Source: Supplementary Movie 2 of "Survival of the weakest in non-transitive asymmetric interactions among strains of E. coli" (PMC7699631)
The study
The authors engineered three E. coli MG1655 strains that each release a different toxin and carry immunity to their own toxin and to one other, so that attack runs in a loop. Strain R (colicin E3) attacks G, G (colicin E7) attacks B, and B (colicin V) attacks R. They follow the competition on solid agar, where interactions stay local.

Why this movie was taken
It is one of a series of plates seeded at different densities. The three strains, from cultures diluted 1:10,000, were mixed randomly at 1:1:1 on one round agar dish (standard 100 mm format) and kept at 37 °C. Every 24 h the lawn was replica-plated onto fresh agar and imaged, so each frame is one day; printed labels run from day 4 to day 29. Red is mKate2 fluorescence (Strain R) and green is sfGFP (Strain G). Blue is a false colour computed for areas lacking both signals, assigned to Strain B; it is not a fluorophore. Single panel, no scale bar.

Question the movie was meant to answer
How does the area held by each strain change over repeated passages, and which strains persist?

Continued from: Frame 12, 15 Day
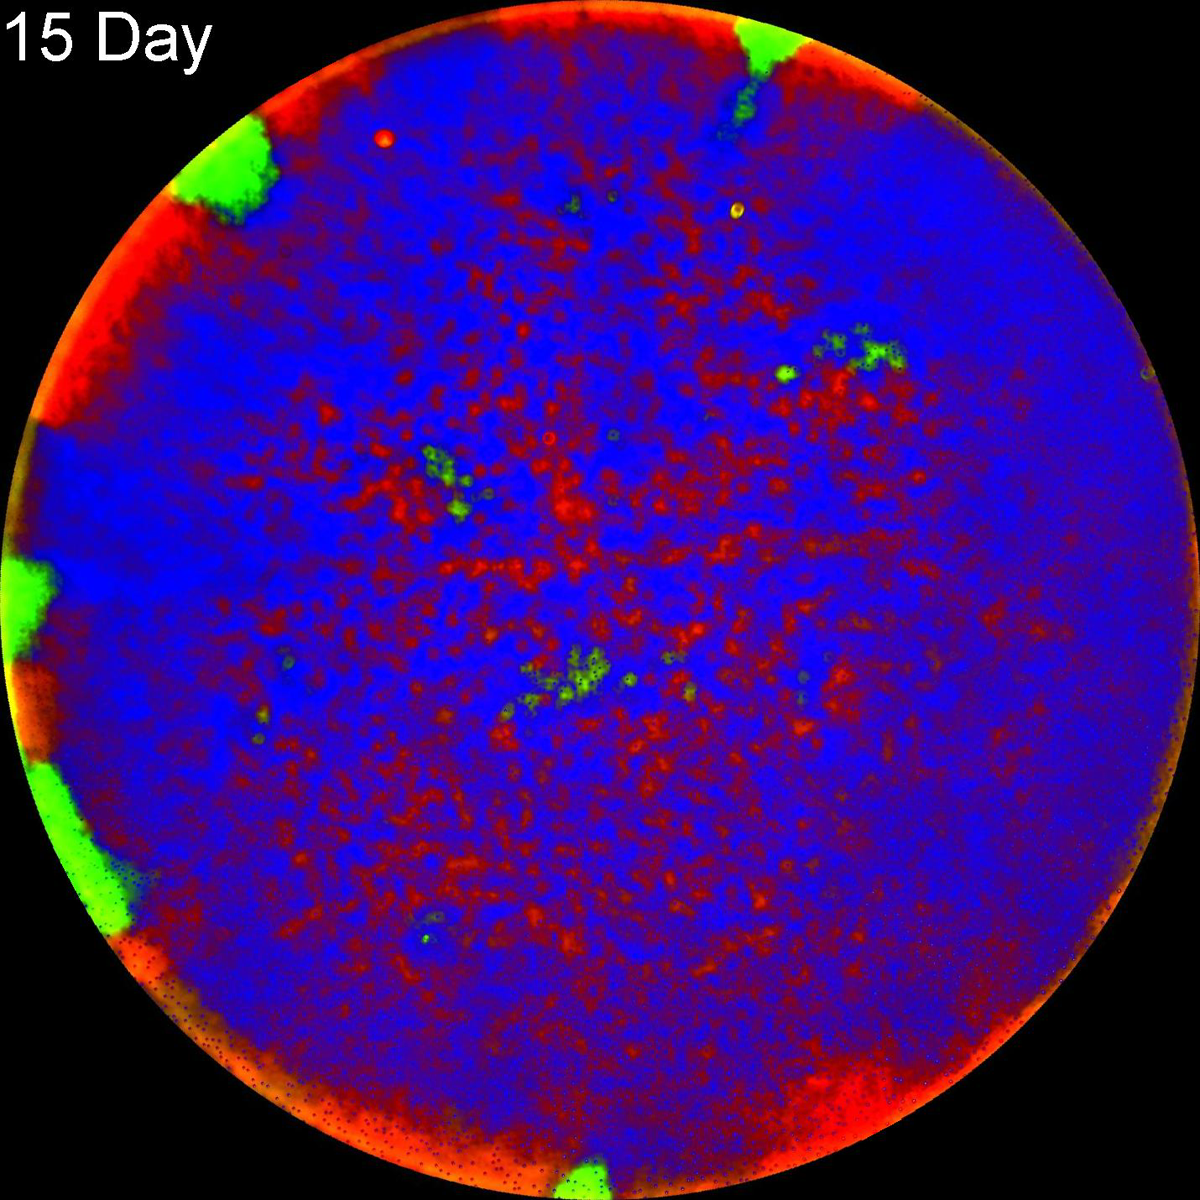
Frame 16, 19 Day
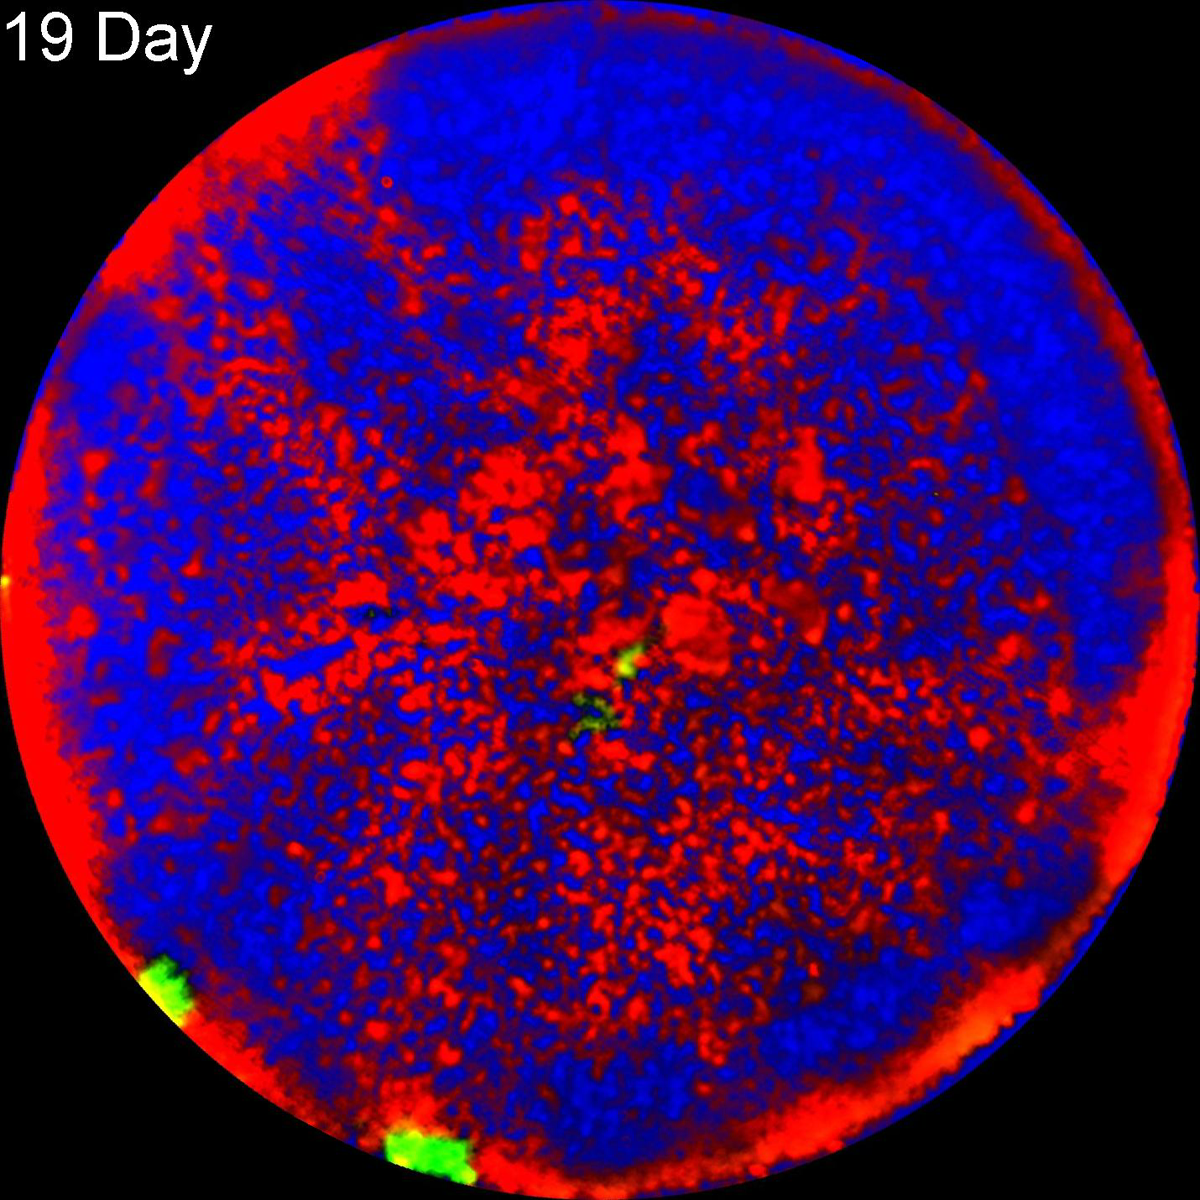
R is closing in on the last G refuges, so the loop is close to losing its middle member. Colicin E3 from flanking R probably kills G faster than surviving founders regrow. The plate was turned by about 45° between days 17 and 18, so G did not migrate along the rim. Allowing for that turn, the upper-rim, bottom and upper-left domains vanish or shrink to a speck now beside thick R. Two rim domains survive, now lower-left and bottom; they thinned by day 18 but look fuller at day 19, through regrowth or scaling. Inside, the right-hand arc is still present at day 16, blurred by haze, and is gone at day 17 with R mosaic in its place; only a small G remnant near the centre remains obvious, with R clumps around it.

As G dwindles, B is largely freed from colicin E7, yet B does not visibly overrun R. R clusters rise, dim and return as dense central clumps, so the day-15 R thinning was not a lasting colicin V advance. R and B still share a fine mosaic, with B inferred.

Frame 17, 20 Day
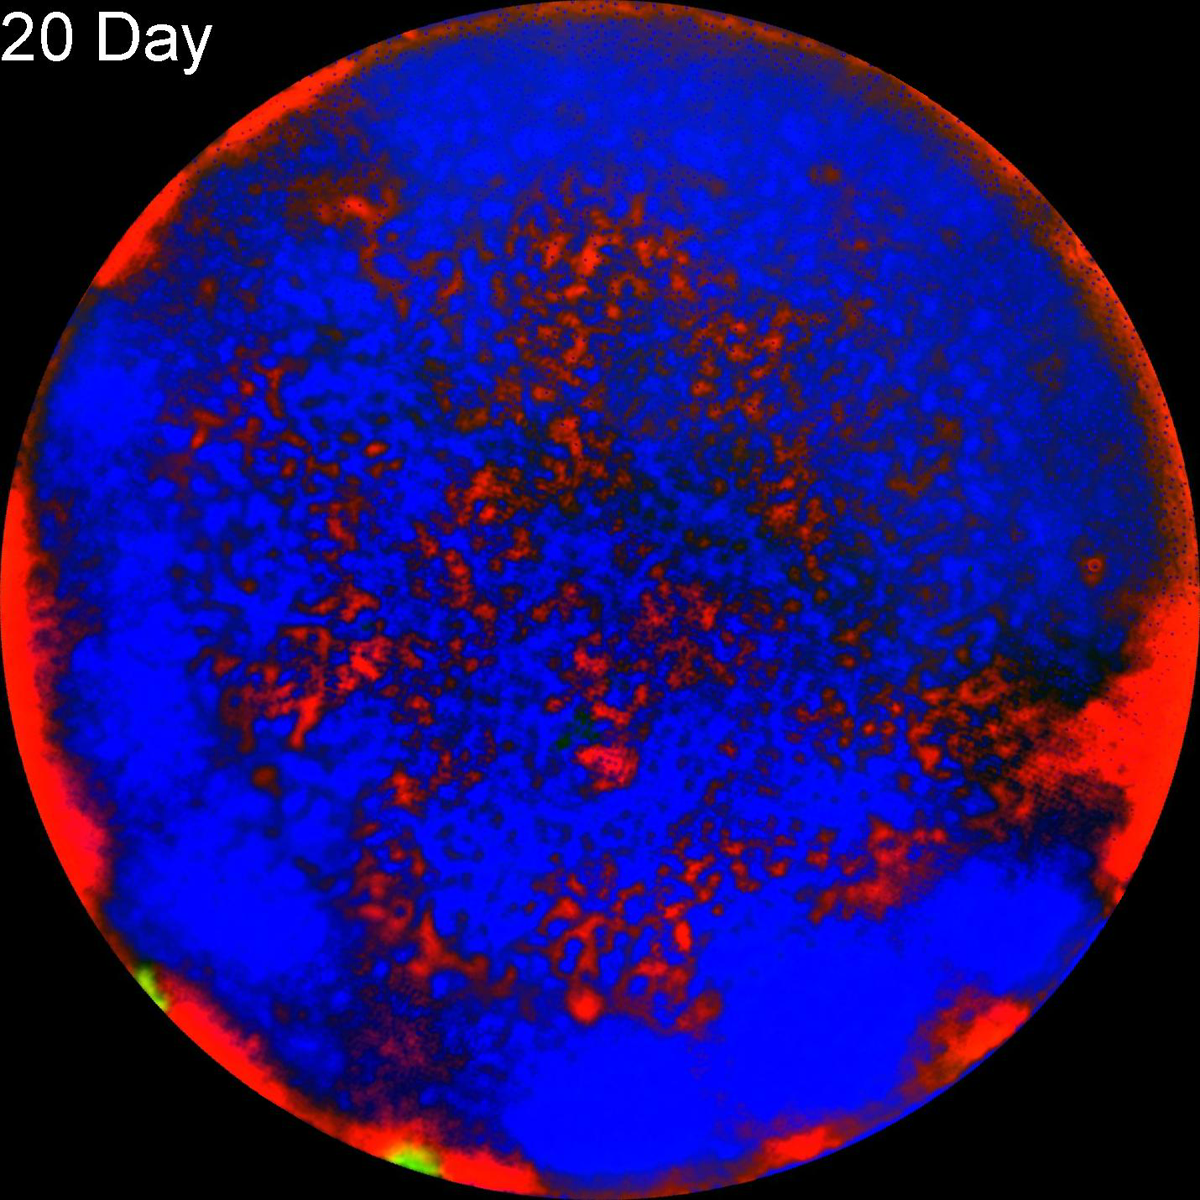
Strain G is nearly gone, while R loses interior ground to lawn assigned to B. Of G's two rim refuges, the lower-left one shrinks to a sliver and the bottom one to a small cap, both pressed against the margin with dense R alongside. The central remnant fades to a trace. Colicin E3 from flanking R is the likely cause, so the fuller look of these refuges at day 19 was not a lasting recovery.

R's mosaic breaks into sparse, dimmer clusters, and its lower-right and upper-left rim bands thin, while thick blocks persist on the left and right rim. With little colicin E7 left to restrain B, colicin V could be eroding the finely divided R, sparing blocks with few borders. However, the broad, smooth non-fluorescent areas near the lower margin appeared overnight, so poor transfer or changed signal scaling could be inflating B's gain. R has rebounded from such dips before; its return or continued loss will help decide.

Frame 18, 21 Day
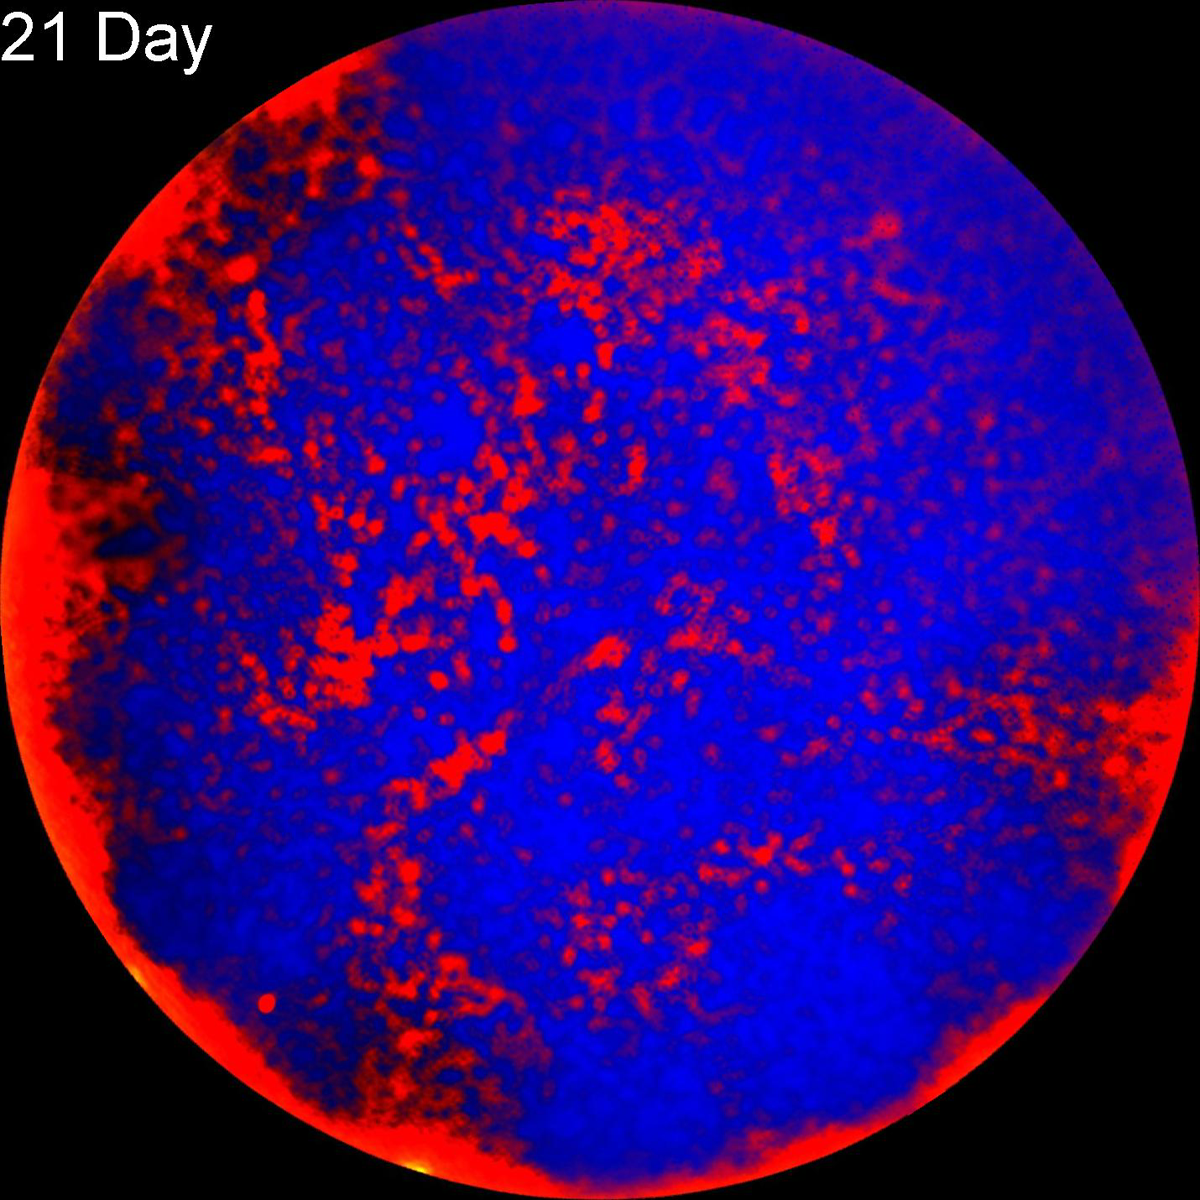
Strain G is down to two rim specks, and the loop has almost become a contest between R and B. Both refuges shrink to slivers at the very margin, embedded in dense R and overlapping its mKate2 signal, and the central trace is no longer visible. Colicin E3 from surrounding R probably leaves too few G founders to regrow after transfer, though a rescaled display could hide faint survivors.

R rebounds in part, so the depth of the day-20 drop was not all lasting loss to colicin V. Its clusters brighten largely where they stood before, suggesting regrowth from local survivors rather than invasion. The smooth lower areas assigned to B now show faint R speckling, so poor transfer or scaling probably inflated B's gain. R's rim band also thickens along the left and lower margins but thins on the right, so brighter scaling alone cannot explain the change. The recovery is incomplete: R covers only about half of the interior it held at day 19, so B, with little colicin E7 left against it, may be gaining overall.

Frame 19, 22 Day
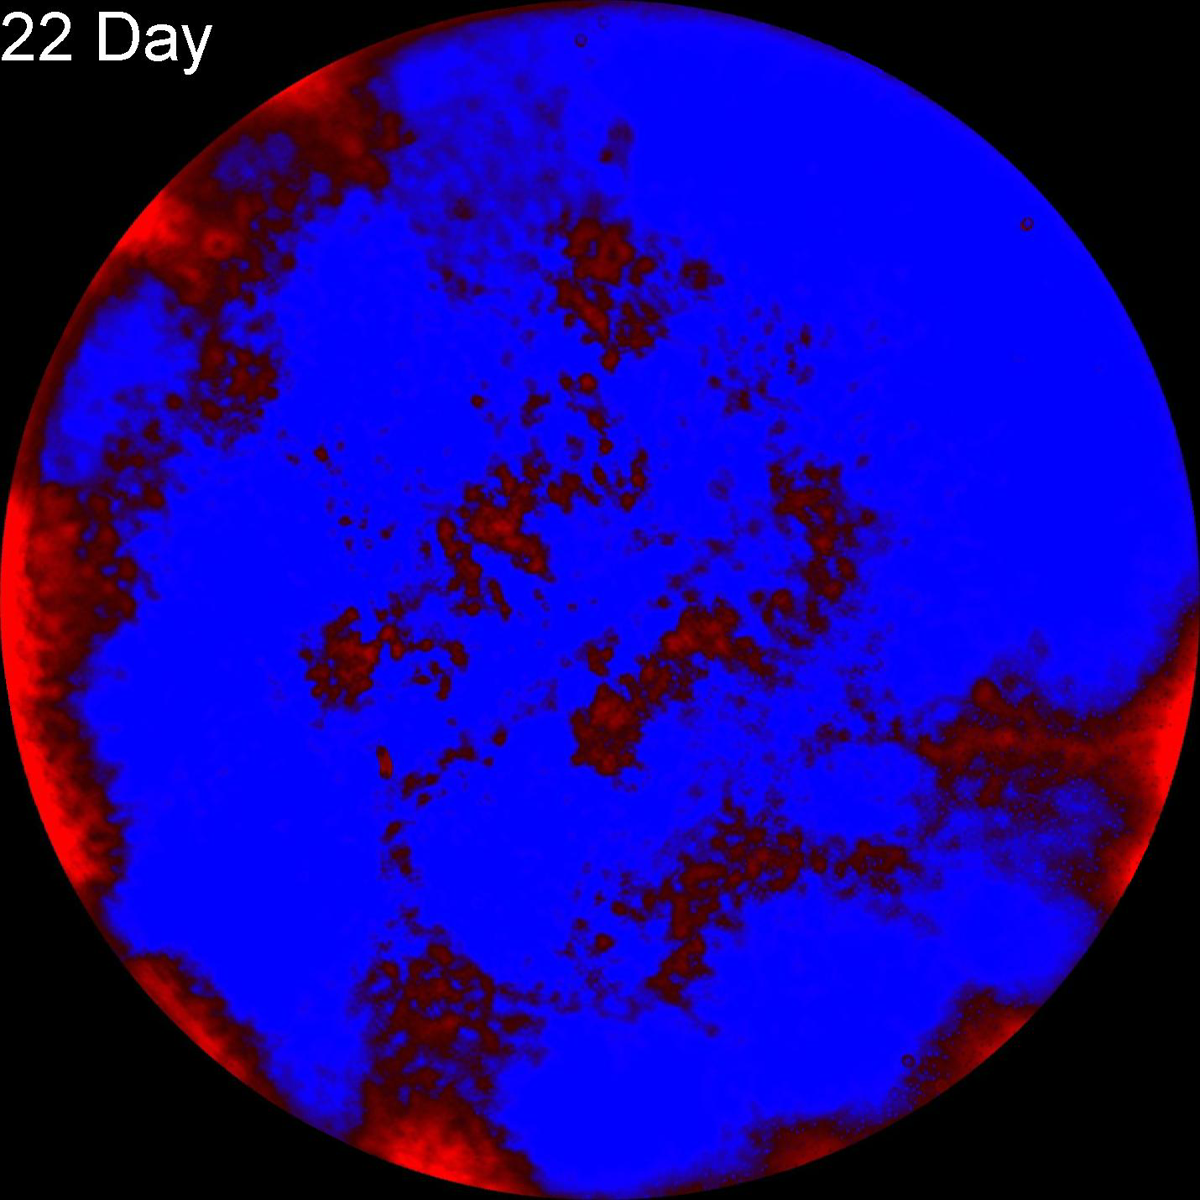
Strain G has dropped out of view, leaving R facing lawn assigned to B. Neither rim sliver still shows sfGFP, as expected if colicin E3 from surrounding R killed the last founders, although this dimmer display could hide a few survivors.

R's fine speckling disappears across most of the interior, while compact clusters persist where they stood. Colicin V would produce this pattern, because scattered R cells are exposed on all sides whereas cells inside larger clones are shielded. The uniform, saturated B assignment and R's overall dimming point to changed scaling too, so the apparent sweep is probably exaggerated.

Some changes are local enough to be biological. R's rim band breaks up along the lower margin, and its lower-left interior chain shrinks to fragments, while clusters just below the centre become more coherent. R is therefore losing some ground but still regrowing from local strongholds. B's advance remains provisional, since R has rebounded from such dips before.

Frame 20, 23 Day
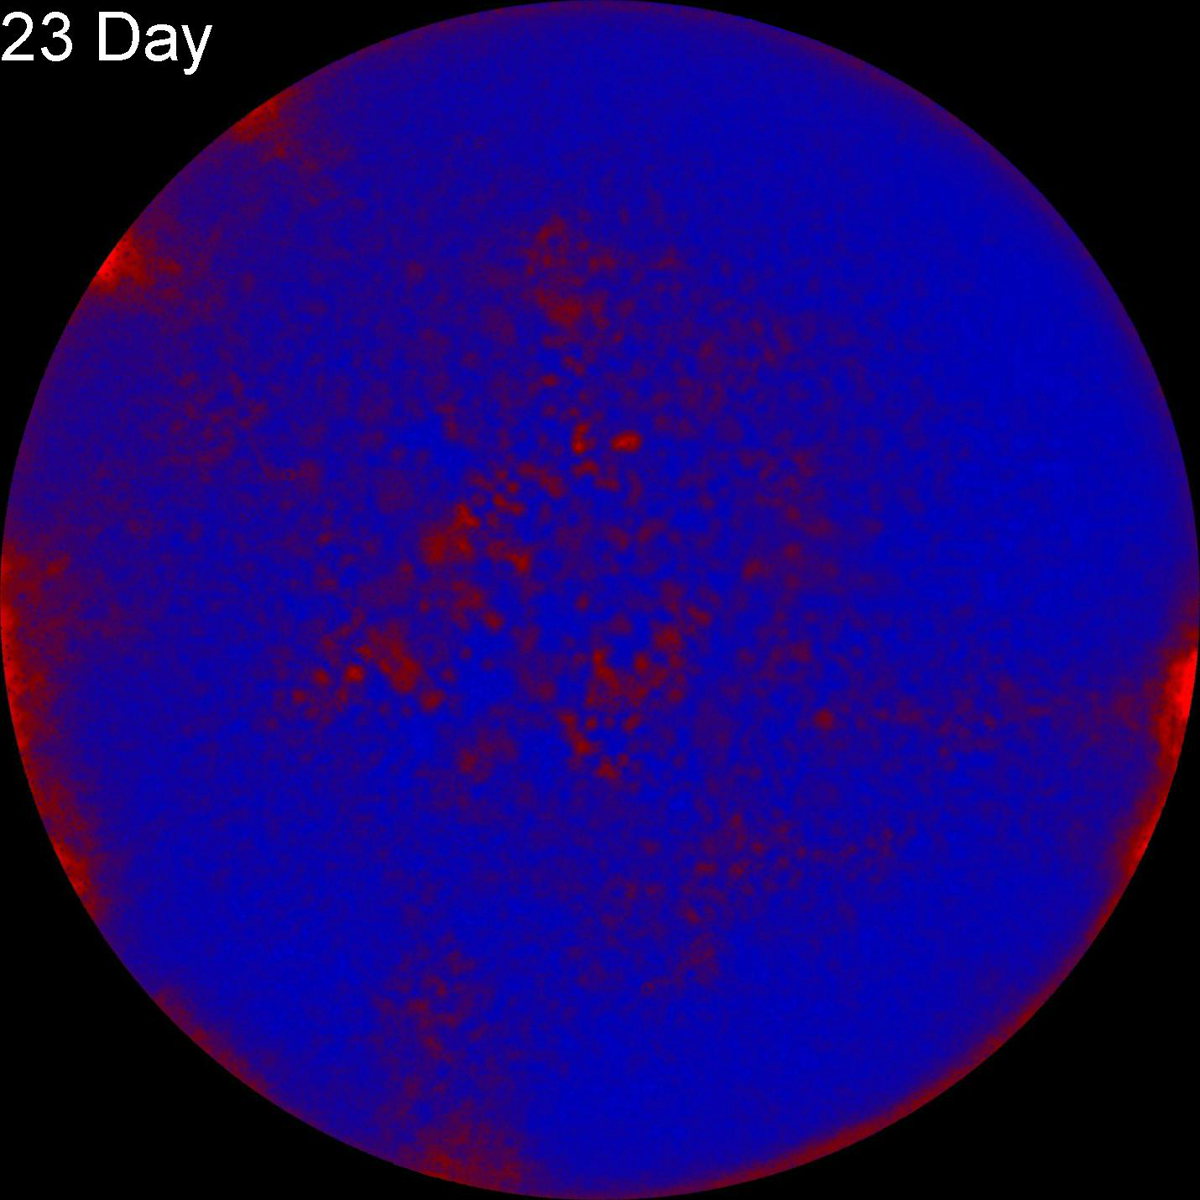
Strain R keeps its map but shines more weakly, so most of this change need not be ground lost to B. R's rim blocks stand where they stood at day 22 with similar relative strengths around the margin, while its brightest mKate2 signal falls by about a third. A dimming that general fits thin growth after poor transfer, or changed scaling, better than colicin V, which should act mainly at borders.

Some losses are local enough to be biological. The upper-left rim block and its inward branch shrink to two small patches at the margin with faint mottling behind, the inward extension from the right rim nearly dissolves, and interior clusters fragment into separate clumps roughly where they stood. Colicin V from surrounding B, no longer visibly checked by G, could kill R at these borders and leave fewer founders for each transfer. Because part of a large block is eroded too, clone size may give R less protection than I suggested at day 22.

Faint, grainy mKate2 mottling has returned across much of the interior, so the day-22 loss of scattered R was at least partly scaling. R still persists, brightest in central clumps and rim remnants, while sfGFP remains undetected.

